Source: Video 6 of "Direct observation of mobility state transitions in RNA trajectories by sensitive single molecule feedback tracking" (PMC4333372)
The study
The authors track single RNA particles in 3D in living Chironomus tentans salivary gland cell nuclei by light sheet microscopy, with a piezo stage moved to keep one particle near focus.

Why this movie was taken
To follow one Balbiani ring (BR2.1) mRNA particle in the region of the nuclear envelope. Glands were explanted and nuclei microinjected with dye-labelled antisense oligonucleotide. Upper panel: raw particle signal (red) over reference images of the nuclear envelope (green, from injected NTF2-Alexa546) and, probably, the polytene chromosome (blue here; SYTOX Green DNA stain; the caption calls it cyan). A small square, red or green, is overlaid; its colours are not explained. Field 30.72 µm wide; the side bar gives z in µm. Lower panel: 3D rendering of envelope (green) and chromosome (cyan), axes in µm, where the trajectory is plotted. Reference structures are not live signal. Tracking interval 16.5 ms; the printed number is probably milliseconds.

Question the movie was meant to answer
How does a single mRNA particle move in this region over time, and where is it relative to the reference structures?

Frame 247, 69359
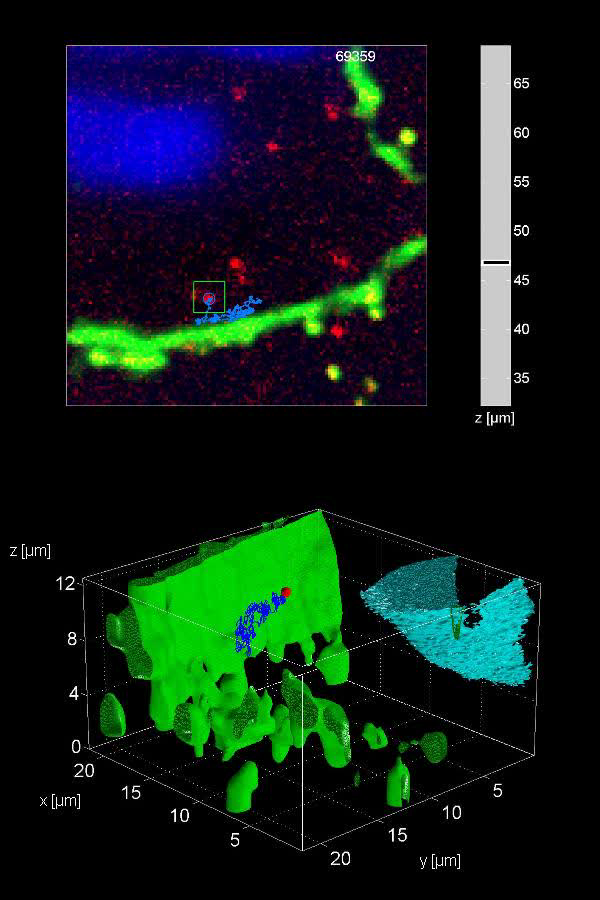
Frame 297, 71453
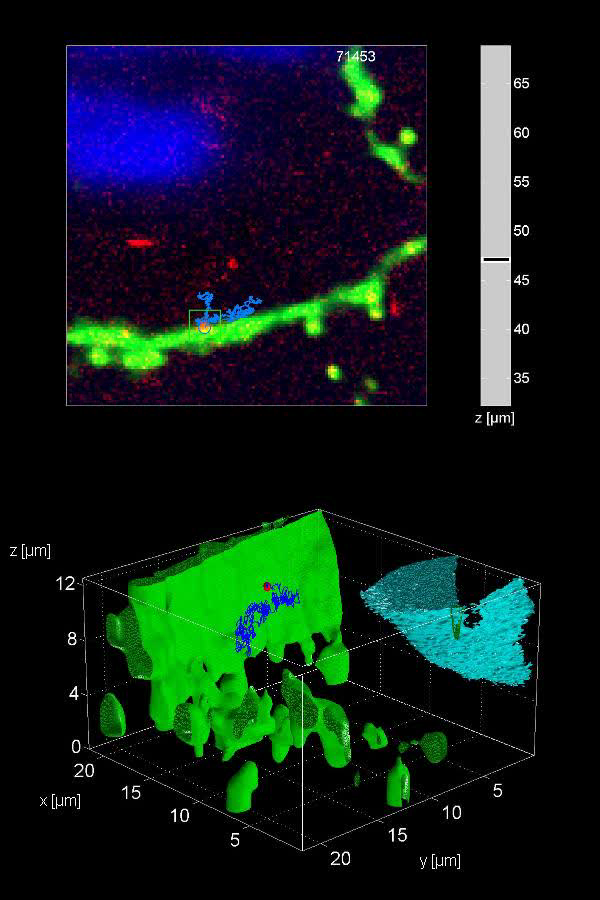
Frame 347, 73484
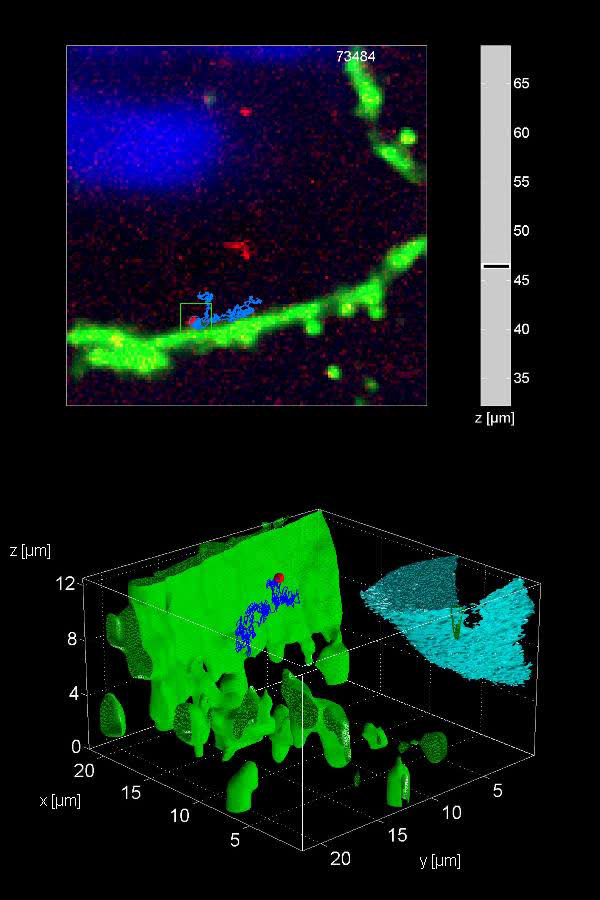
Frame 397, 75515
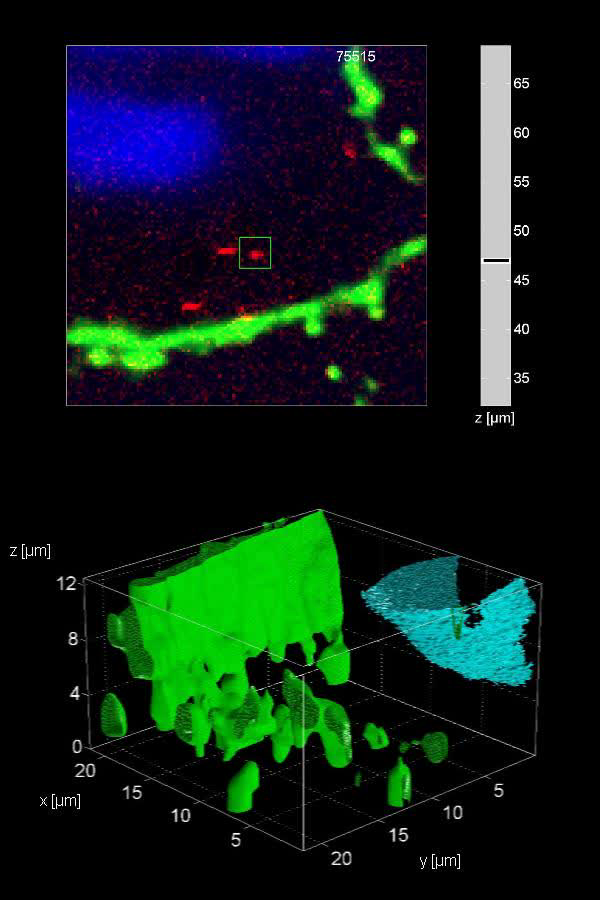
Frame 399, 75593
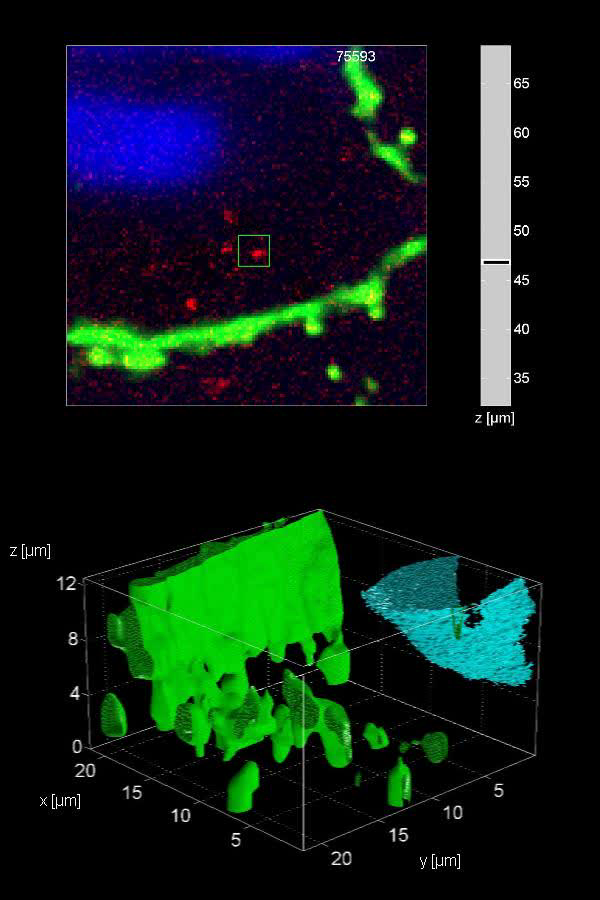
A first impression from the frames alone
Group of about three labelled RNPs keeps nearly the same arrangement in open nucleoplasm. Seen: a compact group appears at 73484. From 74172 to 75593 (about 1.4 s), three spots spaced about 2 µm apart recur in nearly the same triangle in most sampled frames (clearest at 74172, 75093 and 75593). Each spot shifts by only about 0.6 µm or less. The notes treat only one of them, as the new target. Established: at the roughly 0.3 to 0.4 µm²/s estimated for the tracked mRNP, each particle should typically move more than 1 µm laterally in that time, so three independent diffusers would usually lose the pattern. Inference: the RNPs may share a local viscous domain, a nuclear body or a non-chromatin fibrous scaffold, or be tethered to one. Chance slow spells, or different particles replacing one another between samples, remain possible.

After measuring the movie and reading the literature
Slow RNA spots, not a fixed trio
In one movie, one labelled RNA particle lingers for seconds in the open nucleus and a second, flickering one stays within about 3 µm of it, but the two show no shared movement and the third spot comes and goes, so nothing shows that they are held together.

Balbiani ring mRNA particles diffuse through largely chromatin-free nucleoplasm. The first reader saw about three spots keep one triangle for 1.4 s and suggested a shared scaffold or viscous domain. This is one group in one movie, and some decisive tests cannot be run: raw frames, depth of each spot, and labels for nuclear structures are not available.

One spot (A, the microscope's last target) is secure: 74 of 74 frames from 326, 156 of 167 from 233, D about 0.10-0.15 µm²/s without plateau. The second (B) appears at 344 and flickers, found in 36-40 of 56 frames; it is slow with tight linking, but loose linking raises its MSD two- to threefold at long lags, so it may not be one particle. The third (C) is found in 19 of 56 frames, scattered over 2 µm. All three coincide in 10 of 36 frames, with sides varying up to fourfold. The triangle is a product of sparse sampling, although A and B do keep 2.5 ± 0.35 µm late on.

If A and B shared a moving scaffold, their separation would vary less than their own motions predict. The ratio is 1.26, or 0.94-1.18 after removing a position window that I had wrongly imposed on B. Simulation gives 1.02 for independent and 0.60 for half-shared motion (P 0.003 for reaching 1.26); within the reader's shorter window the exclusion is weaker (P 0.038). Separation grew from 1.2 (or 1.8 loosely linked) to 2.8 µm. Immobile spots show no drift. The reader's premise also used D 0.3-0.4; at 0.10-0.15 small shifts are ordinary.

Against my reading: two randomly placed slow spots would be this close about 5% of the time, three 16%; slow motion is rare in the paper's nucleoplasmic ensemble; and 0 of 15 Video 4 tracks away from its bright side had D below 0.2. A shared retention zone therefore stays possible, at about 20% as a rival.

Slow BR mRNPs as such are known: 10% at 0.08 µm²/s in the same gland, absent for dextran (PMC2909143), and the source paper reports nucleoplasmic dwells and cites fibrogranular clusters. It never mentions this group, though its Video 6 still shows red spots there. What would be new is only the proximity, seen once. Why A is slow was not tested.

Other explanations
1. Shared static slow region in which particles move independently: about 20%. For: A and tightly linked B both slow, chance proximity 5% for two spots. Against: C mobile nearby, A drifts 1.8 µm without plateau, B's slowness depends on linking. Not excluded.
2. Rigid or tethered group on one moving scaffold: about 5%. For: late separation sd only 0.35 µm; half-shared motion in the short window ≥364 keeps P 0.038. Against: full-window P 0.003, 90% shared excluded, separation increases, C unstable. Loose or weak coupling is not excluded.
3. Optical or display artefact: about 3%. Astigmatism explains elongated shapes; it does not explain 1-3 µm separations that change, or different onsets (A by 233, B at 344). Immobile spots show no drift.
4. Replacement of particles between frames (overlaps with the main reading): not for A (74 of 74 frames); possible for B; likely for C.

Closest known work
PMC2909143 (opened): nearest. Same gland, BR mRNPs labelled through hrp36; mobilities 2.0, 0.5 and 0.08 µm²/s (45, 45, 10%), the slowest absent for 500 kDa dextran and ascribed to large intranuclear structures. Same: D like that of A. Differs: short-track ensemble, no pairs.
PMC4333372 (source, opened): dwells and slow fractions. Differs: A remains slow about 7 s; listed nucleoplasmic dwells are ≤1.8 s but defined by a jump threshold, so not directly comparable.
PMC5501912 (review, passages opened): mRNPs may transiently interact with interchromatin structures. Siebrasse 2008 and Veith 2010 are cited there; not opened.
Left as new: only that two slow or lingering spots lie close together, seen once.

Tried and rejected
Displacement correlations with the first linker had no stable sign in x (-0.02, -0.53, -0.34, 0.23, -0.08); in y two were positive (0.40 at lag 1, 0.53 at lag 3; others 0.06, -0.09, -0.06). That linker merged A and B in places, so these were not used. The fixed window for B in a check was a flaw; a check repeats the test without it and simulates its effect: no coupling either way, but B's low D is less secure. Brightness: A-B correlation 0.45, with stage z -0.16 (A), -0.40 (B), -0.28 (C): partly shared brightness, which defocus could give; cause not tested. Open-nucleoplasm spots per frame rose from 0.04 to 1.73 as the plane changed, so early frames cannot serve as a control for proximity. First z readout failed, replaced in a check. No repeated frames.

